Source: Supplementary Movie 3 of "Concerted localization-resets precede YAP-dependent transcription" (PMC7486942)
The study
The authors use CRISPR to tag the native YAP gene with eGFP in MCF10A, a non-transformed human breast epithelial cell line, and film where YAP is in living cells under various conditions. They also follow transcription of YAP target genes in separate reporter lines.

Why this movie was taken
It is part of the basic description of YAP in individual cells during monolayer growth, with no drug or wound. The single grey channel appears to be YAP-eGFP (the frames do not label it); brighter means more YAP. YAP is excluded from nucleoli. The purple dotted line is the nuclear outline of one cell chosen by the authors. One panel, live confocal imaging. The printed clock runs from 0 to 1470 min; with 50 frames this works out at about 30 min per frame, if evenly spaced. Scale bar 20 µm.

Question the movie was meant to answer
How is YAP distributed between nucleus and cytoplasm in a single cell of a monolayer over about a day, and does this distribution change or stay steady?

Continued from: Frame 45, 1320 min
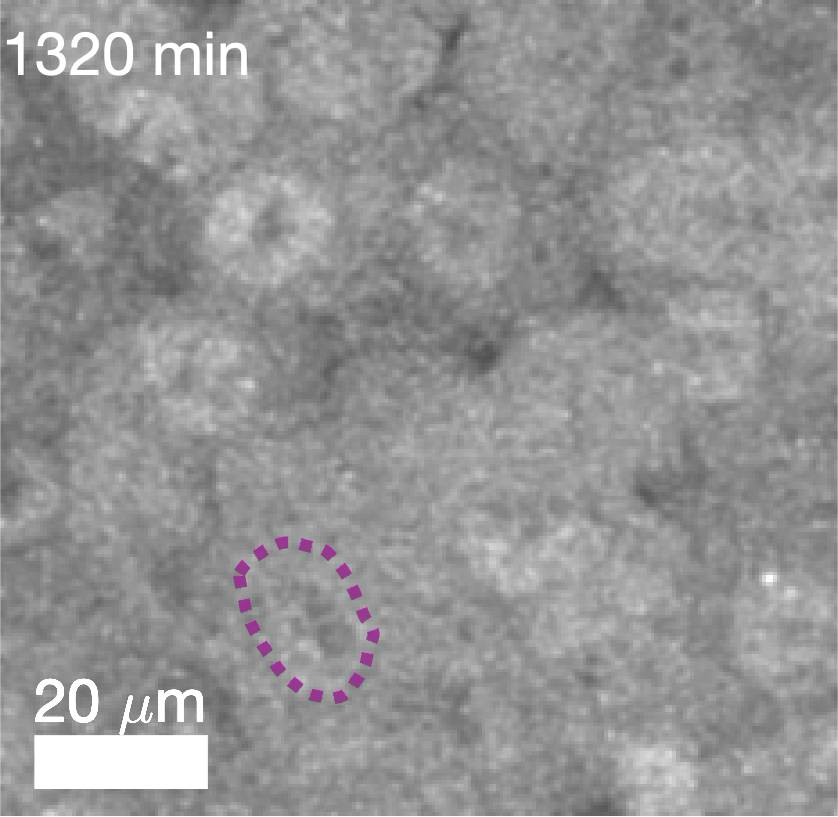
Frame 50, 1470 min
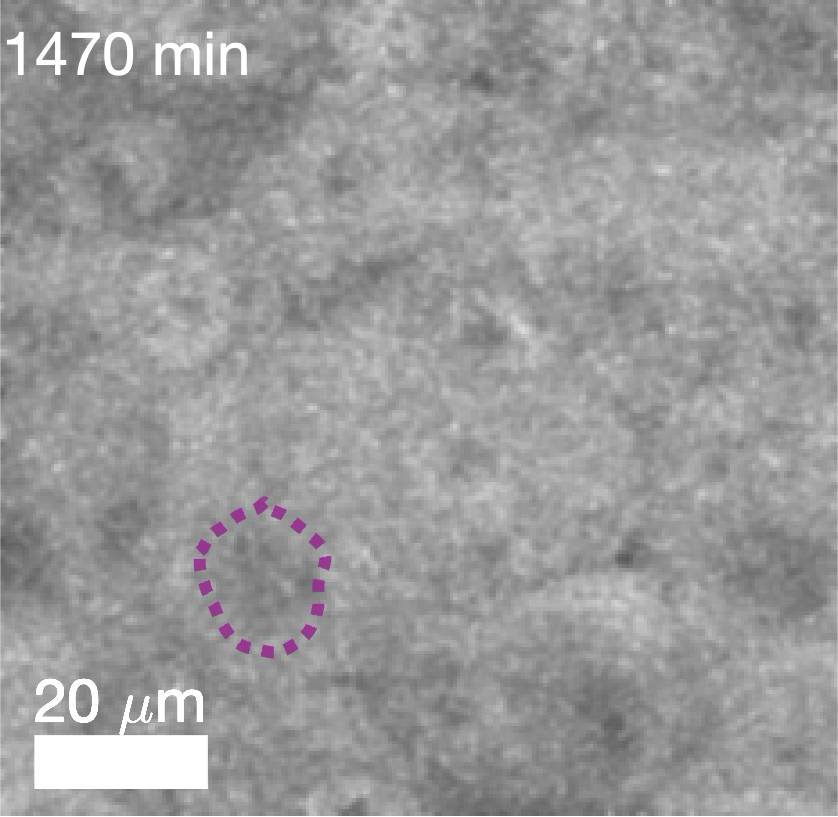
The chosen cell makes a fourth, brief return of YAP to its nucleus and then reverses it. Nuclear YAP is enriched to about 1.15 times the cytoplasm by 1350 min and 1.1 times at 1380–1410, around a dark nucleolus-like patch; it is about level at 1440 and below the cytoplasm, near 0.9, by 1470. Import or nuclear retention probably gains a short advantage before export or cytoplasmic retention prevails. A notch at 1380 does not track the switch, and much of the nucleus's 7 µm displacement is shared with the sheet, which shifts as a whole.

This time neighbours partly join in. The upper left daughter loses its long-held enrichment between 1410 and 1470, and the lower one strengthens by 1380, then fades to modest enrichment. Two nuclei between these cells and the right side of the layer are YAP-poor by 1380. Shared crowding could do this, but contrast softens across the layer, so focal drift may contribute; it would less easily put the chosen nucleus below its cytoplasm.

Over the day, this undisturbed, undividing cell has not held one balance: its YAP repeatedly enters and leaves over hours, irregularly and mostly out of step with its neighbours, some of which also gain and lose nuclear YAP. The movie does not identify the trigger.

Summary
YAP moves through nuclear pores, and its nuclear level reflects the balance of import, export and binding. From other work, LATS phosphorylation favours export and cytoplasmic retention, while spreading and tension favour nuclear YAP. The chosen MCF10A cell, undisturbed and never seen to divide, shifted this balance repeatedly. YAP was level between compartments at 0 min, nuclear-enriched from about 60 to 390 min, then below the cytoplasm from about 450 to 660 min. It re-entered by 720–780 min and was depleted by 810, within one frame interval. A third enrichment peaked at 1050 min and faded by 1230, and a fourth, around 1350–1410, ended with YAP lower in the nucleus by 1470 min. In the two large exits the surrounding cytoplasm brightened as the nucleus dimmed, as expected if YAP relocates. Neighbours mostly followed their own courses, and at least one daughter nearby also lost and regained nuclear YAP. Several cells rounded, and some clearly divided; YAP spread throughout them, probably because the nuclear envelope broke down, and several daughters regained it. Nuclear shape did not predict YAP entry or exit. The trigger remains unknown.

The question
The movie answers clearly for this one cell: its YAP distribution does not stay steady. The nuclear-to-cytoplasmic ratio, without background subtraction, goes from about 1.0 (0 min) to 1.3–1.36 (120–330 min), 0.74 (510), 1.2 (750–780), 0.8 (840), 1.2 (1050), 0.94 (1290), 1.15 (1350) and 0.9 (1470). The first enrichment, the 510 min depletion and the drop at 810 min are the strongest evidence. Changes after about 1100 min are smaller, and falling contrast across the layer makes them less certain. The intervals look irregular, so I would call this fluctuation rather than rhythmic oscillation. One cell, chosen by the authors, cannot show how common this is, what causes it, or whether target genes respond.

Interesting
1. The chosen cell lost nuclear YAP around 390–420 and by 810 min, as neighbours divided. Division might alter local tension or crowding, but its first gain also coincided with a neighbour rounding, and later divisions had no consistent effect, so confidence is low. Test by aligning many nuclear YAP traces to neighbour divisions, with a tension sensor and mitotic blockade.

2. Cells differed in YAP recovery after rounding. The lower-right pair regained nuclear YAP within about 60–90 min and the left pair within about 90–120 min of splitting, whereas the large cell that rounded at 930 min probably had two YAP-poor nuclei at 1110. Those nuclei share one cytoplasm, and two YAP-poor patches preceded the rounding, so it may be binucleate rather than a pair of sisters. Cell size, ploidy or local density may set recovery; confidence is moderate for the difference, low for the cause. Test with nuclear and membrane markers, tracking sisters and binucleate cells at several densities.

3. Nuclear YAP contrast weakened across the layer by 1470 min. Rising crowding may push YAP toward the cytoplasm: in the companion growth movie of this line, many nuclei are strongly YAP-poor by 3270 min and most by 4170. In other monolayers YAP responds to density even though general nuclear transport does not (PMC11423809), so Hippo signalling is a likelier route than pore mechanics alone. Focal drift could mimic part of the fade; simple bleaching is less likely, because overall signal does not fall. Confidence is low. Test with z-stacks, a nuclear reference and cell counts, then LATS inhibition.

